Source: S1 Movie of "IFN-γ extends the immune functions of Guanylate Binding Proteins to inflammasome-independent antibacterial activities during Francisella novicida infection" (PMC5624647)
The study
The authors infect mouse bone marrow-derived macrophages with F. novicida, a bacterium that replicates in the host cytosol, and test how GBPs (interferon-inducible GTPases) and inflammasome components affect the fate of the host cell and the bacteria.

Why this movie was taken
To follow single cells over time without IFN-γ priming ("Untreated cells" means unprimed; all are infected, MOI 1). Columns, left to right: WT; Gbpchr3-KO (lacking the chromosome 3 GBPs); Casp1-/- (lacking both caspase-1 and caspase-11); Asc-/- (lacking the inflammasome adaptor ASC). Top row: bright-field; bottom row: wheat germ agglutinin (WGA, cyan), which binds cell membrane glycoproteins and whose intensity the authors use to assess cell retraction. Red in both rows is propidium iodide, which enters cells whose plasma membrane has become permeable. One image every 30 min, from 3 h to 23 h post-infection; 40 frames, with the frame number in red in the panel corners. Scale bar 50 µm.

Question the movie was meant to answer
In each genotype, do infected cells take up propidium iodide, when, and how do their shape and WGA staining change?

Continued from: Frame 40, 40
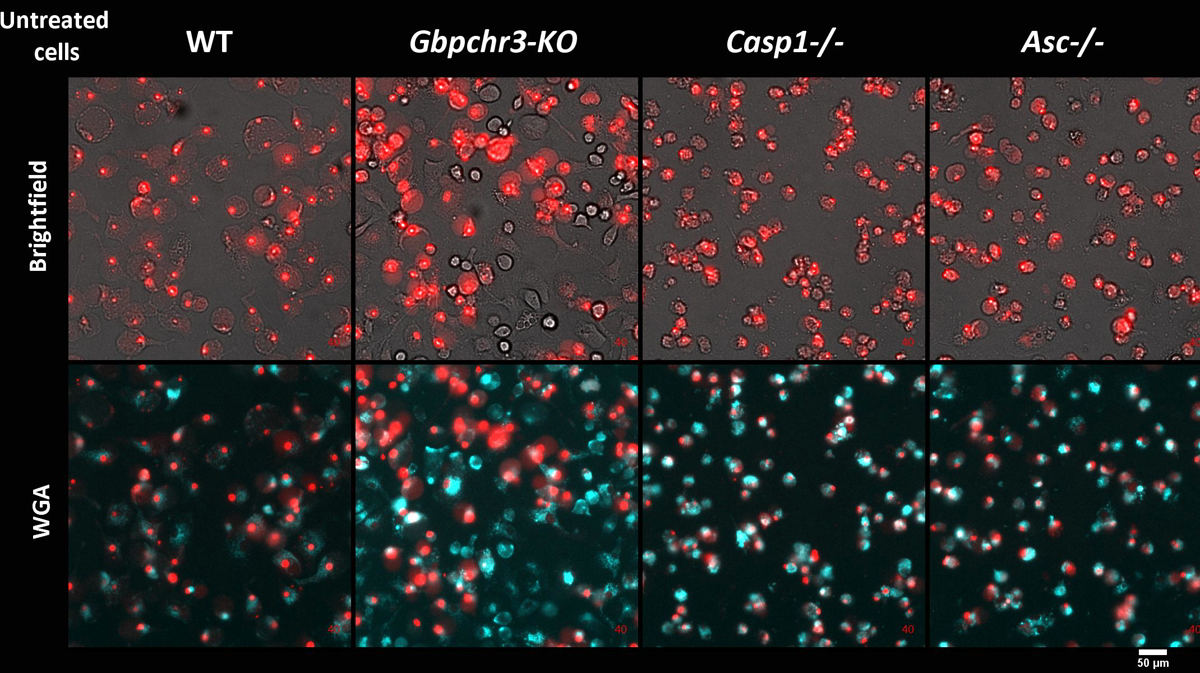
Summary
*F. novicida* is known to replicate in the macrophage cytosol, where GBPs help expose its DNA to AIM2; ASC then recruits caspase-1 for pyroptosis or caspase-8 for apoptosis. At 3 h most cells were spread and impermeable. WT macrophages died in a wave, steepest at about 6-7 h with a tail to about 10 h, ballooning with bright nuclei and weak WGA. *Casp1-/-* cells rounded and blebbed from about 5 h, then took up propidium mainly from 8.5 to 12.5 h, as in apoptosis with secondary necrosis. *Asc-/-* cells stayed mostly spread to 7.5 h, then shrank; they became permeable from about 9 h, fastest between 11 and 17 h, with most lost by 22.5 h. *Gbpchr3-KO* cells died singly at first, faster after about 13 h and fastest after 21 h, by ballooning and by blebbing. Self-induced GBPs therefore probably set how quickly the inflammasome fires, and caspase-1 how the cell dies. The companion movie of IFN-γ-primed cells fits this: most WT cells are already permeable at 3 h, while *Gbpchr3-KO* shows none until after 9 h.

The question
Cells of all four genotypes take up propidium, but at different times and in different shapes. WT cells do so early, swollen and with weak WGA (clocks 5-10, with a tail to clock 15). *Casp1-/-* cells retract and brighten for WGA first (clock 10), then become permeable (clocks 15-20). *Asc-/-* cells do so late and mostly compact, with concentrated WGA and only occasional balloons (clocks 15-40). *Gbpchr3-KO* cells do so late and in mixed forms, with many still impermeable at clocks 30 and 40.

The movie answers clearly for order and shape, but only partly for infected cells: bacteria are unlabelled, there is no uninfected control, and *Gbpchr3-KO* began denser with more dead cells. Primed *Gbpchr3-KO* cells start with no permeable cells in the companion movie, so that early death is probably background.

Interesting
*Casp1-/-* cells bleb about when WT cells start to lyse. The two deaths may share one upstream trigger, with caspase-1 choosing only the outcome; in other work, ASC recruits caspase-8 when caspase-1 is missing (PMC7408007). I am moderately sure of the timing and less sure of the cause. Imaging ASC specks with a caspase-8 or caspase-3 reporter, and deleting caspase-8 or gasdermin E, would test both the trigger and the later leakage.

Late *Gbpchr3-KO* deaths gather beside corpses. Bacteria released by lysis may infect neighbours, or crowding may create the pattern; confidence is low to moderate. Fluorescent bacteria, gentamicin in the medium and spatial statistics on matched densities would separate these.

*Asc-/-* macrophages retract and die late without general ballooning. This could be ASC-independent apoptosis or collapse under bacterial load. I am confident of the delayed death, not its mechanism. Uninfected *Asc-/-* controls, AIM2 deletion, caspase inhibitors and a replication-defective bacterium would help distinguish them.

